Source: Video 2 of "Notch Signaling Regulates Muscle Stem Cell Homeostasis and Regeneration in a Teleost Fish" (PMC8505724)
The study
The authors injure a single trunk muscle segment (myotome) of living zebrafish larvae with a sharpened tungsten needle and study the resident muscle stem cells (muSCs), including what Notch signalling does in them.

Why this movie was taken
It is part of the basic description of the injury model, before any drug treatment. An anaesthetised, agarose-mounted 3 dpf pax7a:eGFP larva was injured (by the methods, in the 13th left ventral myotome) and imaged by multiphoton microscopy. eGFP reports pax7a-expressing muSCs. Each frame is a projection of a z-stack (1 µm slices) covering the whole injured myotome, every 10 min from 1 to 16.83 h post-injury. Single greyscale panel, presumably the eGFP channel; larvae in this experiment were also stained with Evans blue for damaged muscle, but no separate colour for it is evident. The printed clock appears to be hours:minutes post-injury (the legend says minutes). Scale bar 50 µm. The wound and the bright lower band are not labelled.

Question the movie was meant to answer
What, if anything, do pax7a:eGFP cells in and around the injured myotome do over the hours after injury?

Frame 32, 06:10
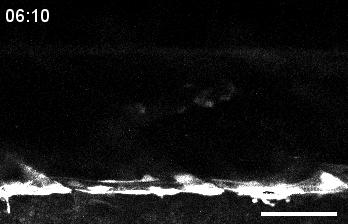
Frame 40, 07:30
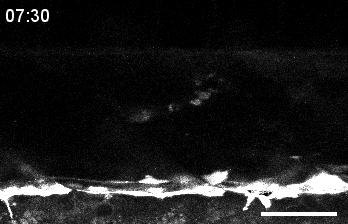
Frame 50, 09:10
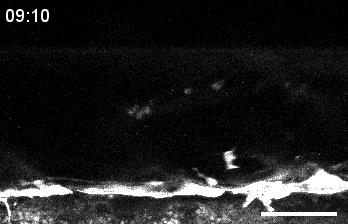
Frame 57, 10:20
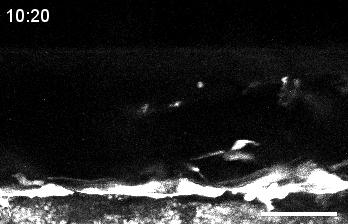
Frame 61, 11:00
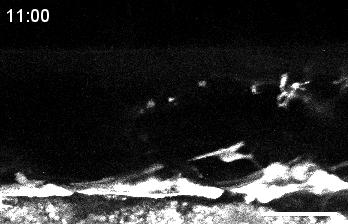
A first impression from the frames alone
A cell rounds up at the myotome margin, probably divides as it leaves, and both products enter the muscle. Seen: a wedge-shaped eGFP-bright cell (7:30) withdraws its tip, becomes a compact sphere about 8:00, stretches toward the muscle and appears as two barely touching bodies at 8:40. One body is detached by 9:00. The other puts its contents into a thin process at 9:20-9:40 and leaves too. Established: muSCs divide at myosepta even without injury, and self-renewal is often expected to leave one cell behind. Inference: this would be an expansion of the migrating pool coupled to exit, with no visible reserve cell left. Without a chromosome marker, a hidden neighbour remains possible.

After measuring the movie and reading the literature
A muscle stem cell probably divides while leaving
In one injured fish larva, one glowing cell at the lower edge of the muscle rounded up, became two cell-sized bodies within 50 minutes, and both moved off the edge into the muscle, which most likely means that this one cell divided as it left.

What cannot be tested comes first. There is no chromatin marker, no raw z-stack and no uninjured time-lapse, so mitosis is inferred, and any link between division, exit and injury is untested. The finding is one event in one larva.

The event is there. A wedge-shaped, eGFP-bright cell at the ventral margin withdraws its tip at 7:30-7:50, is compact and about 9 µm wide until 8:10, then lengthens into the muscle and forms a waist. Two bodies are separate at all four thresholds tried by 8:50. Both move independently. The lower one lies 89-98% within the outline of the earlier compact cell, then sends out a process and moves its bulk along it into the muscle. Drift is at most half a pixel per frame and frames are not repeated or spliced in this interval.

A division during exit is the best reading, at about 80%. The main rival is a second cell exactly behind the first. Against it, the body has a single peak when it is least saturated, and two from 8:30, and the lower body arises in place. In its favour, this is a saturated projection and area rises about 28% from the compact stage to the two bodies. Rounding alone is weak evidence, because the same group describes rounder cells after detachment.

The wider interpretation must be narrowed. About 4 of 5 eGFP cells that appear on the muscle side show no such sequence, although most come from depth or appear during an imaging change and may have exited unseen. The lower product fades in place over about an hour; a spindle returns at the same spot during that change, and its identity is inferred. No conclusion about a missing reserve cell is possible, because the saturated band contains many eGFP cells. Most GFP+ cells were proliferative at 4 dpf even without injury in earlier work, so the division need not be a response to the wound.

The source paper uses its time-lapses to count migrating cells, and BrdU for proliferation. Fig. 2A at 08:50 marks the upper body but not the lower. Nearest in print, Pipalia 2016 describes pax7a cells dividing in wounds and a cell that leaves the myoseptum and then divides. What remains is a single likely case of division during exit with both products entering. It is a reminder that counts of recruited cells may include cells born on the way.

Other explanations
1. HIDDEN NEIGHBOUR, two cells stacked in depth (0.14). For: projection, saturation, 28% area rise, and another cell demonstrably entering from depth at frames 53-57; a dim shape near (184,179) in frames 37-41. Against: that shape is more than 20 px away and fades there; one intensity peak in frame 37 when only 17% of the body is saturated; the lower body is 89-98% inside the compact outline. A neighbour exactly behind would still escape these tests.

2. ROUNDING AS PART OF DETACHMENT, then loss of a fragment (0.05). For: rounder cells on entering the myotome in this line at 7 dpf; the lower body later fades. Against: it is 35-49 µm², extends a process and moves its bulk along it.

3. NON-MUSCLE CELL, compatible with division or not (about 0.1). For: pax7a:GFP marks xanthophores strongly. Against: pfeffer background with fewer xanthophores; cells enter the muscle and become spindle-shaped.

4. DISPLAY, SPLICE OR REGISTRATION ARTEFACT (<0.02). Against: sub-pixel drift, continuous frames 36-57, separation at 4 of 4 thresholds.

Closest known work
NEAREST: PMC4920144 (Pipalia 2016; opened). Same: larval pax7a:GFP cells divide and migrate into wounds; in its Movie 3 a pax7a/pax7b dual-labelled cell leaves the vertical myoseptum, divides, and one daughter fuses into a nascent fibre (read in text, movie not seen). Left as new here: one likely division at the ventral margin during exit, with both products entering the muscle.

PMC4548158 (Knappe 2015, same laboratory; opened). Same line and injury model; BrdU shows proliferation, and most GFP+ cells were already proliferative at 4 dpf without injury. Differs: with 30-min frames, 'we do not see evidence of proliferation using time-lapsed imaging'.

PMC10508982 (same line; opened). Same: detachment from 6 hpi and a rounder shape in the myotome. Differs: passages read do not link rounding to division.

PMC12917047 (mouse intravital, 2026; opened). Same: sister cells migrate in the same or opposite directions after mitosis. Differs: mouse, not at an exit margin.

Gurevich 2016 (Science; not opened, not found in PMC). Only its title, on asymmetric division of clonal muscle stem cells, was seen; it may contain a closer case.

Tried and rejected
GFP conservation between the single body and its products: saturated, cannot be used.
Fixed-row segmentation cut off the lower body; replaced by a narrowest-link cut and a four-threshold test. The earlier statement that a thin link remained at 8:50 was wrong: rows overlapped, but the bodies were already separate.
Peak counting: informative in frames 37 and 46-47, uninformative on the saturated plateau.
Possible second division at frames 62-65 (compact body 63-72 µm², gone at 65): falls in the imaging change, no conclusion. The compact-body search also flags bright masses in the band (frames 1-13, 61-63, 75), so compactness alone is not specific.
The other movie as a control: no time axis.
Searches for Gurevich 2016: not found.

